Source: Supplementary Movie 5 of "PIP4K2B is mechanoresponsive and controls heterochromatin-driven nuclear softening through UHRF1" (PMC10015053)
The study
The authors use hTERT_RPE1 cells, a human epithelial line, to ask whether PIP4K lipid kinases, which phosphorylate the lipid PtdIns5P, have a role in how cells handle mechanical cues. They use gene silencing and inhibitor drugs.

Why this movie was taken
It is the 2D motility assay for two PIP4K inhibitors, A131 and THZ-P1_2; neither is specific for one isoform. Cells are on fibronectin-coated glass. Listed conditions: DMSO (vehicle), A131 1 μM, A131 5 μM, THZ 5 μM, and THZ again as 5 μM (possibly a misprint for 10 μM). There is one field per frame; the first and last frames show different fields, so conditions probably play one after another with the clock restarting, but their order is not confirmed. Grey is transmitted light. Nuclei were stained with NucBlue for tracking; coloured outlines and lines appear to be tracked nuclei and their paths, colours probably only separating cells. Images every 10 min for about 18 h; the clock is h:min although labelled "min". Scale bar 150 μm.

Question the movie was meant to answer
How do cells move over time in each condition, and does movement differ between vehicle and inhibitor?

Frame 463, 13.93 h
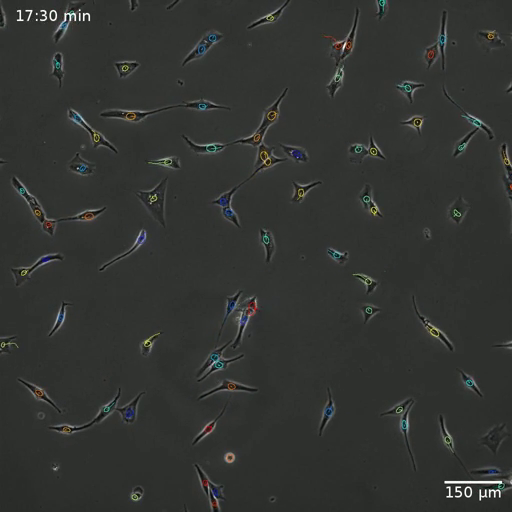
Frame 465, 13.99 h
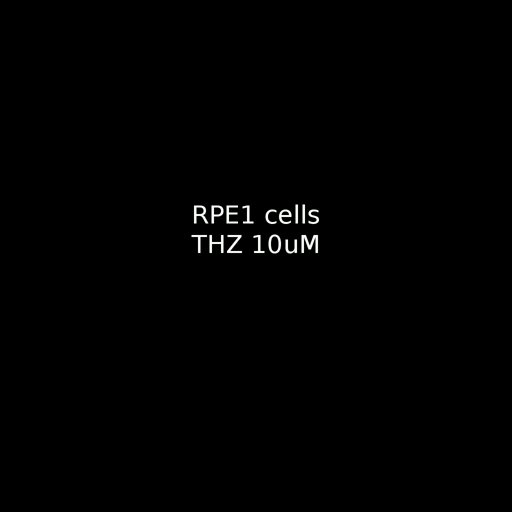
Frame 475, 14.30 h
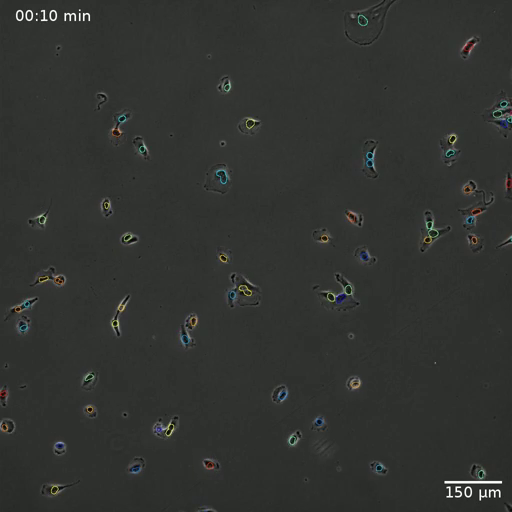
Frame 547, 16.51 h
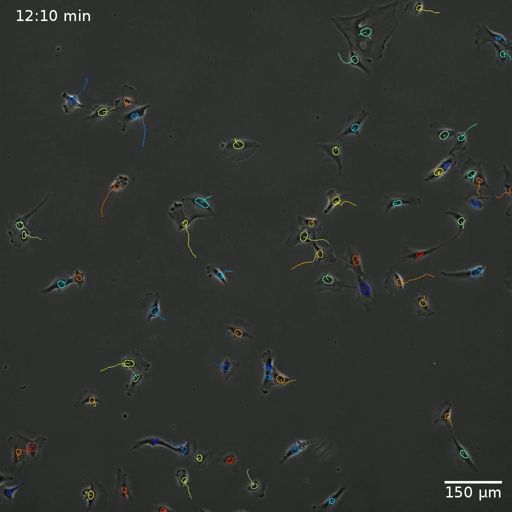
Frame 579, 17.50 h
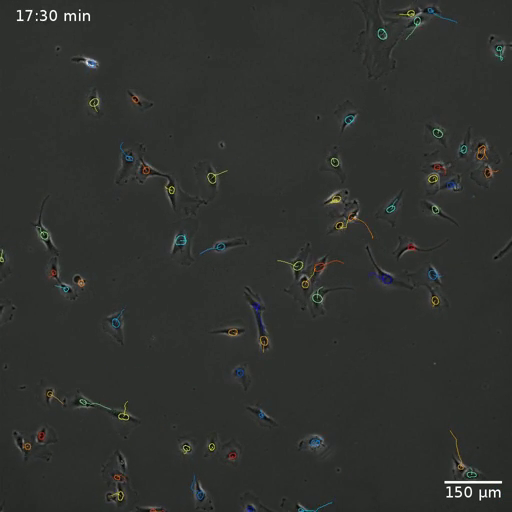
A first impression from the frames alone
A second cell appears to retrace an earlier migrant's path about five hours later. Frames: one cell runs up toward the upper-left group between about 3:50 and 12:00. A second cell starts behind it and to one side, passes close to the first cell's 6:40 position by about 12:00, and by 14:40 lies almost where the first cell was at 9:20. The two do not touch on the way. Inference: the first cell may leave a footprint (deposited or remodelled fibronectin, retraction fibres, membrane remnants) that guides the second. Trail guidance is known in other cells, but the notes treat paths here as undirected. Coincidence, a shared attraction to the group, or a track-identity error remain possible.

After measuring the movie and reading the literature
One cell retraces another's path hours later
In a dish of human epithelial cells, one cell travelled about a quarter of a millimetre along almost exactly the route another cell had taken five to six hours before, and one similar pair turned up in another movie, but two pairs in 13 fields cannot show whether the first cell left a trail.

What cannot be shown comes first. These movies have no matrix or membrane label, so no trail can be tested; the one search for a visible deposit found none, at 2.6 um per pixel. Within this field, path reuse is not commoner than in shifted paths.

What is seen is one event. In the 10 uM THZ-P1-2 field a second cell moved 256 um between frames 535 and 562, its nucleus on average 7.4 um and never more than 15 um from the path of a first cell, which had passed 4.7-6.5 h earlier and was at least 160 um away. Splicing and identity errors are unlikely.

The history differs from the first account. Both cells began in one touching cluster, and the follower first left the opposite way. It later came within about 30 um of two other nuclei and pointed towards the same group. Two persistent cells with one origin and one goal could do this. Pieces of other cells' paths did as well in 0.6% of trials by initial heading, 1.4% by rough direction and 5% by exact direction.

I searched all 13 fields of Movies 3, 4 and 5. Two pairs had same-direction runs of 150 um or more: this one, and one in the sh-2B#1 field of Movie 3, where a lone cell joined another's route and kept to it for about 300 um, roughly five hours behind, with one corner cut by about 30 um. Pooled, with both cells tracked at the same time, there were 9 runs of 60 um or more against 4.3-4.7 in shifted paths, and 4 of 100 um or more against 0.3-0.9. Without the two pairs, 6 and 1 remain, which shifts often reach. The excess rests on two pairs chosen by looking. Nothing links it to drug or knockdown: shorter runs also occur in control fields, and there is one field per condition.

The source paper does not report it; its trajectory plots are re-centred on one origin. Footprints that guide MDCK cells and mildly affect RPE1 are known, as are exosome trails followed by HT1080 cells and vesicle-rich trails used by breast cancer cells.

Verdict: a real overlap with undecided cause, at best a new instance of known trail following. The decisive test is many sparse control fields with unbroken tracks and a fibronectin or membrane label, scoring later cells that meet an old path against path-shifted controls.

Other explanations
1. Chance, with 2. shared origin or goal: about 50% together. For: common starting cluster; follower pointed 4-15 degrees from the upper-left group at frames 540-560; wiggles about the straight line correlate only r = 0.58 and differ by 7.8 um rms, as large as the wiggles (7.9 and 10.1 um), so much of the match is two nearly straight runs; no excess without the two pairs. Against: pooled long runs exceed shifted paths; the sh-2B#1 pair had separate starts and no group ahead.
3. Guidance by touching other cells. For: contacts at 532 and about 550-553, chain after 562. Against: at sampled frames 535-547 the nearest nucleus was 77-126 um away. It may act at the start and end.
4. Scratch or uneven coating. Against: temporal-median brightness on the path is 46.8, against 46.5-47.1 within 30 um. An invisible coating difference is not excluded; low.
5. Identity error or drift. Against: continuous by eye, and other cells do not share the motion. Below 3%. Fragment errors do matter for opposite-direction counts: both DMSO runs of 100 um or more vanish when simultaneous tracking is required.

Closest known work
Nearest: PMC8257581 (d'Alessandro 2021, opened in passages). Cells leave long-lived footprints (fibronectin, laminin) that steer later movement; RPE1 on substrates conditioned by earlier cells moved slightly but significantly further. Same cell type and idea. Differs: conditioning by a whole batch, mostly on printed lines. Left as new: only a single free RPE1 cell retracing another's route about 5 h later, in two pairs.
PMC7190671 (Sung 2020, opened in passages): HT1080 cells follow labelled exosome trails in 2D. Differs: tumour line, trail seen.
PMC9091308 (opened in passages): followers use hyaluronan- and vesicle-rich trails of breast cancer cells.
PMC10431708 (opened in passages): fibroblast tracks on glass steer cancer cells.
PMC9733225, PMC11352285 (search openings only): retinal pigment epithelial cells make migrasomes; no path following mentioned there.

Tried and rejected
First nucleus detector found about a third of nuclei, replaced. Rotation-and-wrap null, 13 versus 2.1 runs here: dropped, since it destroys clustering and allows nearby leaders. A version needing an unbroken leader track lost the target event. The fixed version recovers it as 175 um, so passes the positive control but under-measures length. A slow version stopped after one field. On-path texture excess (1.37 versus 0.48-0.80) came from the drawn track line and vanished at longer delay. Pooled opposite-direction reuse: 12 versus 4.3-4.7, falling to 6 versus 2.5-3.5 with simultaneous tracking, none of 100 um or more; suggestive, but not checked by eye. A tighter 8 um radius gave 13 versus 4.1-5.5 same-direction runs, without the simultaneous-tracking check. Shifts are few (24) and not independent.

